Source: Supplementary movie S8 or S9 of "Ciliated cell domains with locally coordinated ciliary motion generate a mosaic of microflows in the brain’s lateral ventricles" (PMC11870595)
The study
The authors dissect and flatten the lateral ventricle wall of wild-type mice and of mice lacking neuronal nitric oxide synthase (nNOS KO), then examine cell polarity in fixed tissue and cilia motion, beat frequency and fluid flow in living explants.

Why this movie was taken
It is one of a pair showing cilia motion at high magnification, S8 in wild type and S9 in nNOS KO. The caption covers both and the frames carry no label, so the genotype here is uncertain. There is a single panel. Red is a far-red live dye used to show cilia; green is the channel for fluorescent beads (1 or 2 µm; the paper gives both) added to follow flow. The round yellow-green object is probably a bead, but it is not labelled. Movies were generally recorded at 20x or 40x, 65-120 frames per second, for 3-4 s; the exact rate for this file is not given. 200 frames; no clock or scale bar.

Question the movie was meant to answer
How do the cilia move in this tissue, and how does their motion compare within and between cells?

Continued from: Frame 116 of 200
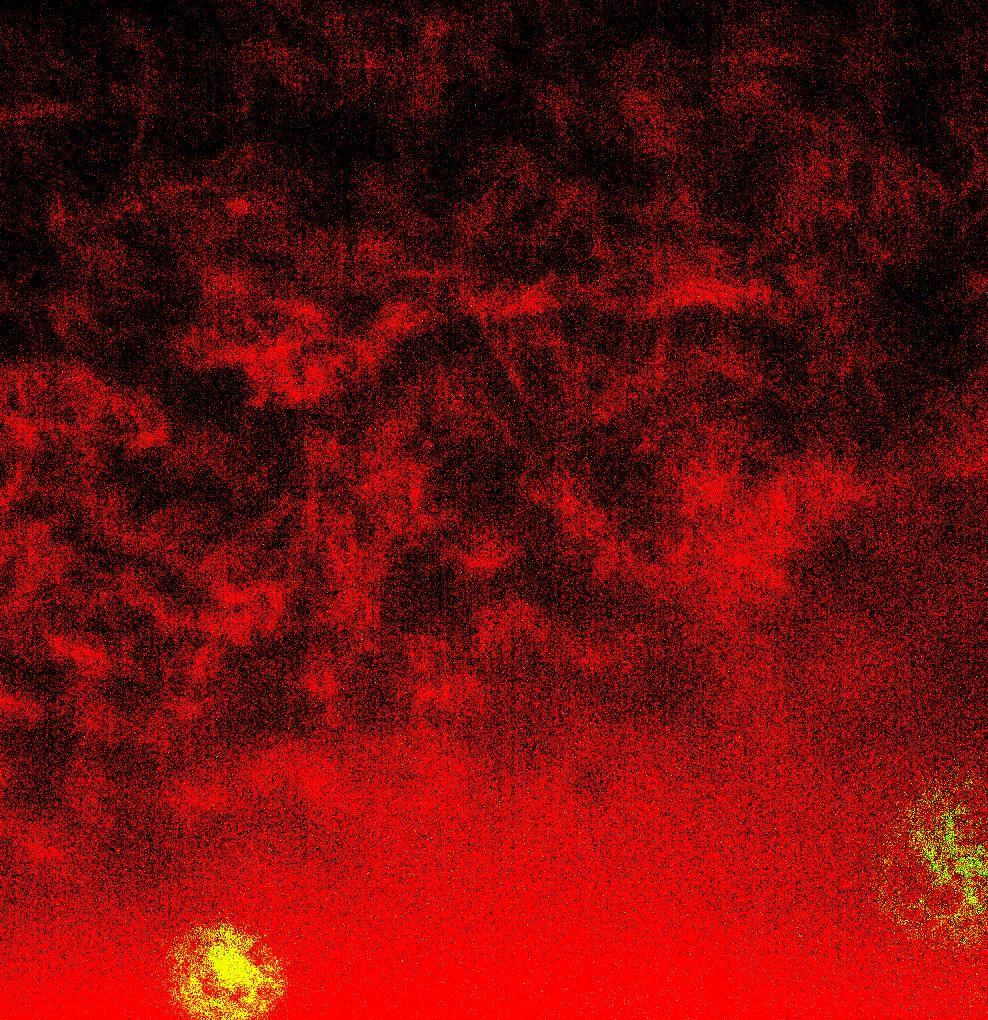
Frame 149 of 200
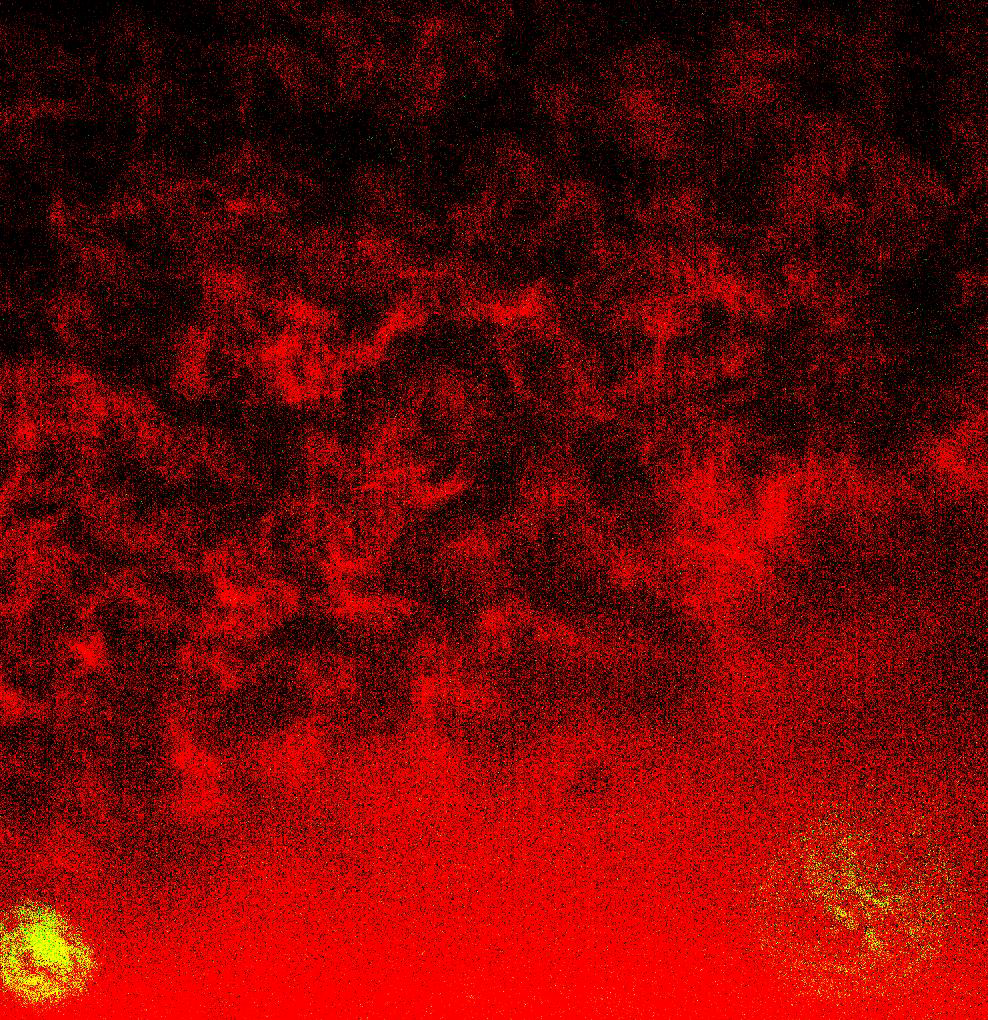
The ependymal cilia keep driving directional, pulsed transport for about two more beats. The first bead travels faster again, about a quarter farther than over the previous stretch of equal length, and is leaving at the edge of the field. The second, fainter and more blurred, covers less and is probably moving farther from focus. Over the last cycle it moves chiefly as the first is slowing: the flow shares a direction but not exact timing, as expected if local tufts with different periods set each pulse.

The mid-field tuft sweeps from separate, parallel strands into a tapered arm and holds it while the first bead almost stalls. The bead's largest surge, around frames 132-139, instead begins as the previous arm finishes withdrawing and continues through the early sweep. Earlier surges came as the arm reached full extension, so bead and bundle have changed their relative timing. That makes this bundle an unlikely sole driver of the bead, and neither phase can be called the power stroke. The neighbouring oblique band forms and disperses again. Genotype remains open.

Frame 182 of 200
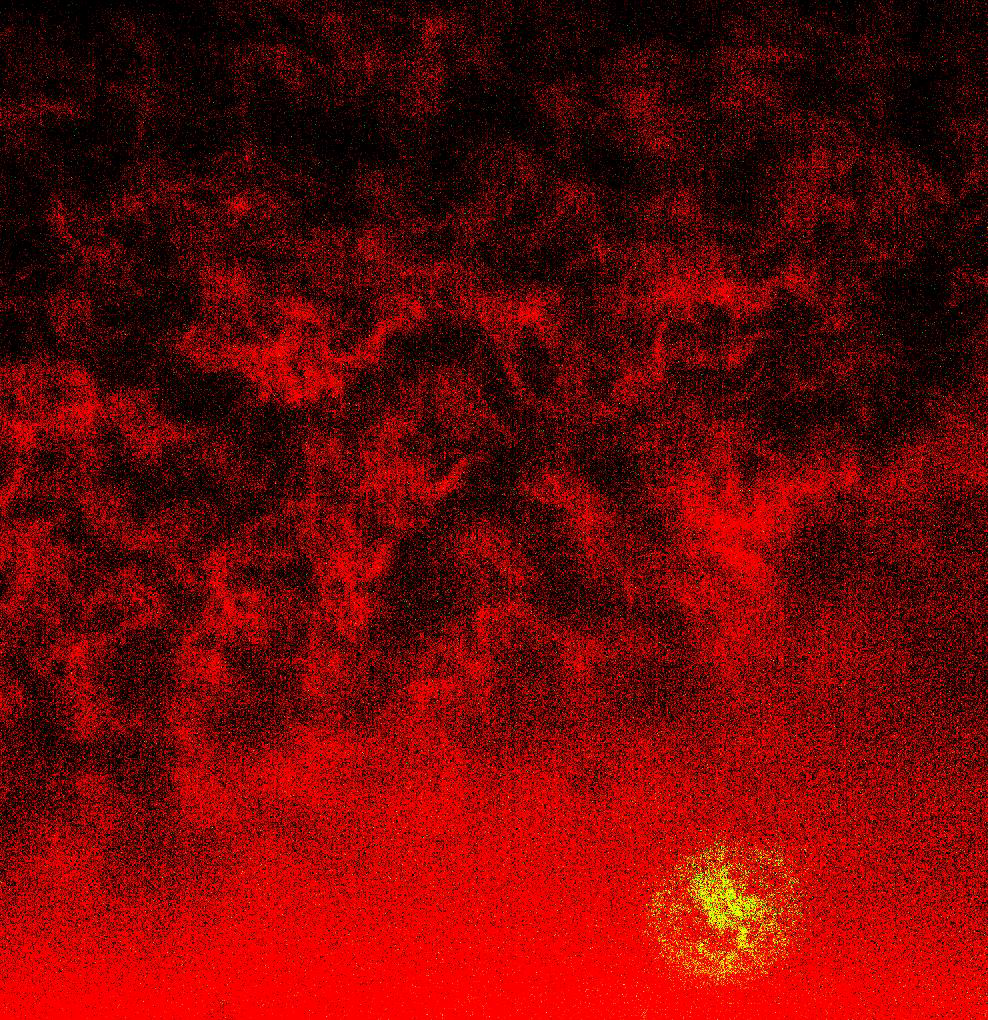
The ependymal cilia keep pushing fluid in the same direction in pulses, with no loss of rhythm. The first bead has left the field. The second has carried on toward the same side, covering more ground in the latest cycle than in the one before, while its image brightens and tightens, so it is now approaching focus.

The second bead moves in steps: one around frames 156-160, a stall, a stronger surge around 165-170, a near-stop for about five frames and a slower advance to the end. The first step comes as the mid-field bundle sweeps into the pocket, but the stronger surge comes as the bundle withdraws; the stop falls in its steep-edged stage, and movement resumes with the next sweep. The bead therefore keeps no single relation to this bundle, as expected if several tufts with different periods push it, and the power stroke stays unassigned.

Mid-field cilia form a steep edge twice, about 18 frames apart, each time sweeping out into an arm that ends as an oblique strand. Neighbours change shape at their own rates while the steady strand holds; this tests neither aligned axes nor genotype.

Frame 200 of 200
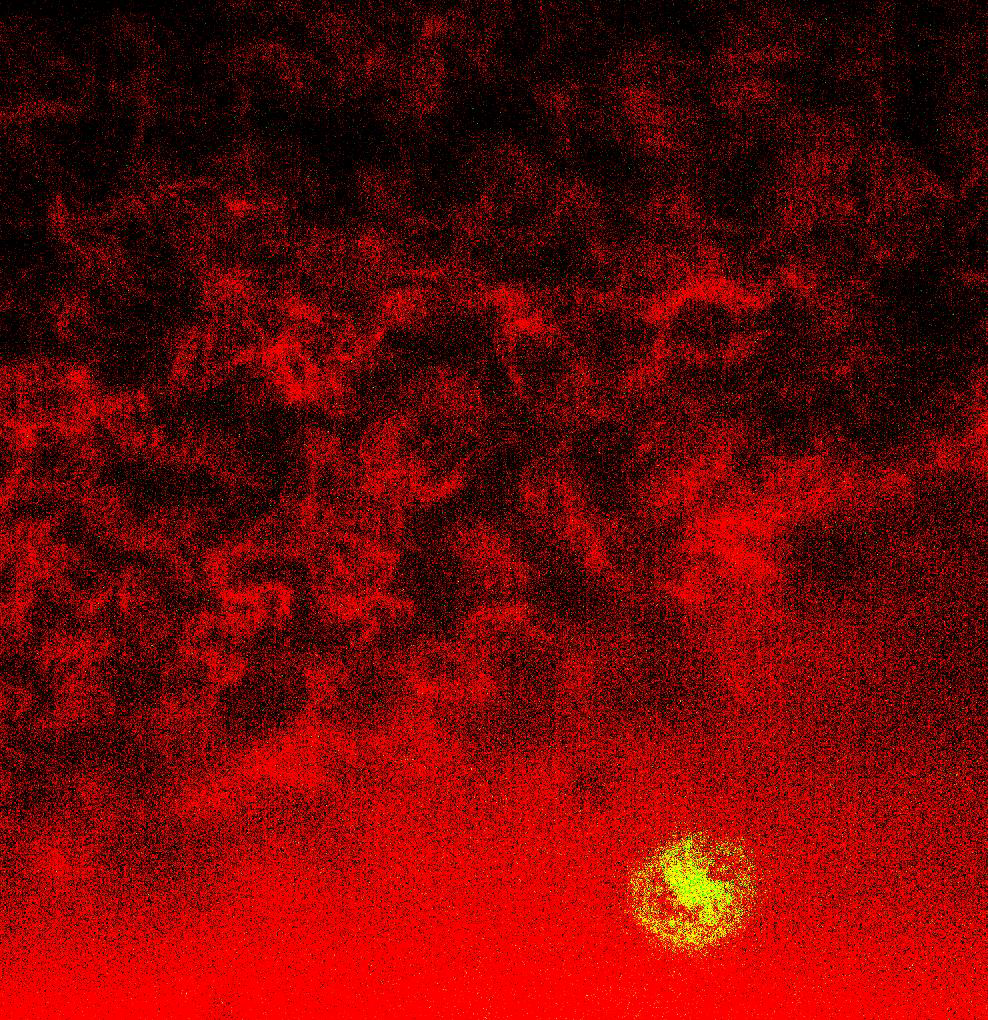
The ependymal cilia in mid-field complete one more beat at an unchanged rhythm, giving about 11-12 cycles over the movie without visible fatigue; tufts with other periods complete roughly 10 to 15. Beside the dim pocket, the oblique strands disappear within a few frames, the bundle returns to a steep edge, and a curved arm then reaches out again. The large tuft's oblique arm also disperses and re-forms. Neighbouring cilia curl into a hook not seen at the start of this interval, so individual strokes or focal positions vary while each tuft keeps its own rhythm. The filaments far from the haze, and a lane between two bands of beating tufts, remain still.

The second bead creeps through mid-cycle, moves farther as the mid-field arm re-extends, then slows. Its image keeps tightening, supporting approach to focus. Pulsed, directional transport thus persists, implying enough shared stroke direction to yield net local flow despite unequal frequencies. Without cell borders, a clear power stroke or a labelled comparison, alignment within and between cells, and any nNOS effect, remain unresolved.

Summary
Ependymal cilia line the ventricle wall and push cerebrospinal fluid. From other work, dynein sliding of microtubule doublets bends each cilium, and anchored basal bodies set its stroke direction. Here many tufts beat from start to end, but not everywhere: the third of the field farthest from the haze, and a lane between two bands of beating tufts, hold stained filaments that never move rhythmically. The beating tufts do not share one frequency. The mid-field bundle and the tuft in the kymograph (12 quick returns, from about frame 8 to 198) both repeat about every 17 frames, roughly 4-7 Hz at 65-120 frames per second. Other tufts steadily take from about 13 to 19-20 frames. Even the fastest, at most about 9 Hz, would be slow beside the 28-36 Hz reported in rat ependyma at 30-37 °C (PMC3555703), if the stated frame rates apply.

Fluid moved in pulses, about 17 frames apart at first. The first probable bead reached the field's edge by about frame 141 and was gone soon after 160; a second, entering near frame 85, followed the same way until frame 200. The first sped up progressively, travelling more than twice as far per cycle by frames 119-136 as before frame 49.

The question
The movie answers this partly. Within a tuft, cilia move largely as bundles: the mid-field bundle sweeps in, pauses and retreats (frames 1-14), then repeats about every 17 frames. Its fastest visible phase is the sweep in, not the retreat. Between tufts, which probably belong to different cells, periods differ, so most phase relations drift: over the movie the mid-field bundle slips by about two cycles against its fastest compared neighbour and about one against part of the large tuft, while staying near step with the kymograph tuft. The two beads' shared drift implies enough common stroke direction for net local flow.

Alignment within or between cells remains unproven, because cell borders are unmarked and the power stroke is unassigned. The genotype is unlabelled and no comparison is shown, so nNOS effects are not addressed.

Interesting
1. Each tuft keeps its own stable period, so fluid coupling is too weak to lock the whole field. A zebrafish nose epithelium shows similar frequency patches, with cilia of one cell beating at a similar frequency (PMC9940908). I am confident of the unequal periods, less so that each patch is one cell. A live cell-border marker with a frequency map would test that; raising viscosity would show whether stronger coupling merges patches.

2. The first bead moves fastest, on average over frames 22-126, as the mid-field bundle finishes its fast sweep, although that sweep points against the drift. Later the order changes: the first bead surges early and stalls while the arm is held (132-148), and the second surges as the bundle withdraws (165-170). Hidden cilia nearer the beads, with other periods, may drive them. Confidence in the timing is moderate, in the cause low. Side-on imaging with many beads at known heights close to one tuft would separate these, and show whether height explains the first bead's speed-up.

3. Stained filaments in the far third, the quiet lane and the thin strand stay still beside beating tufts. They could be immotile cilia, ciliary bases in a deeper plane, or other stained material. I am confident they are steady, because beating simulated at the far third's brightness would have been detected, but not of their identity. A focal series, then fixing the same field and staining for acetylated tubulin and axonemal dynein, would distinguish them.

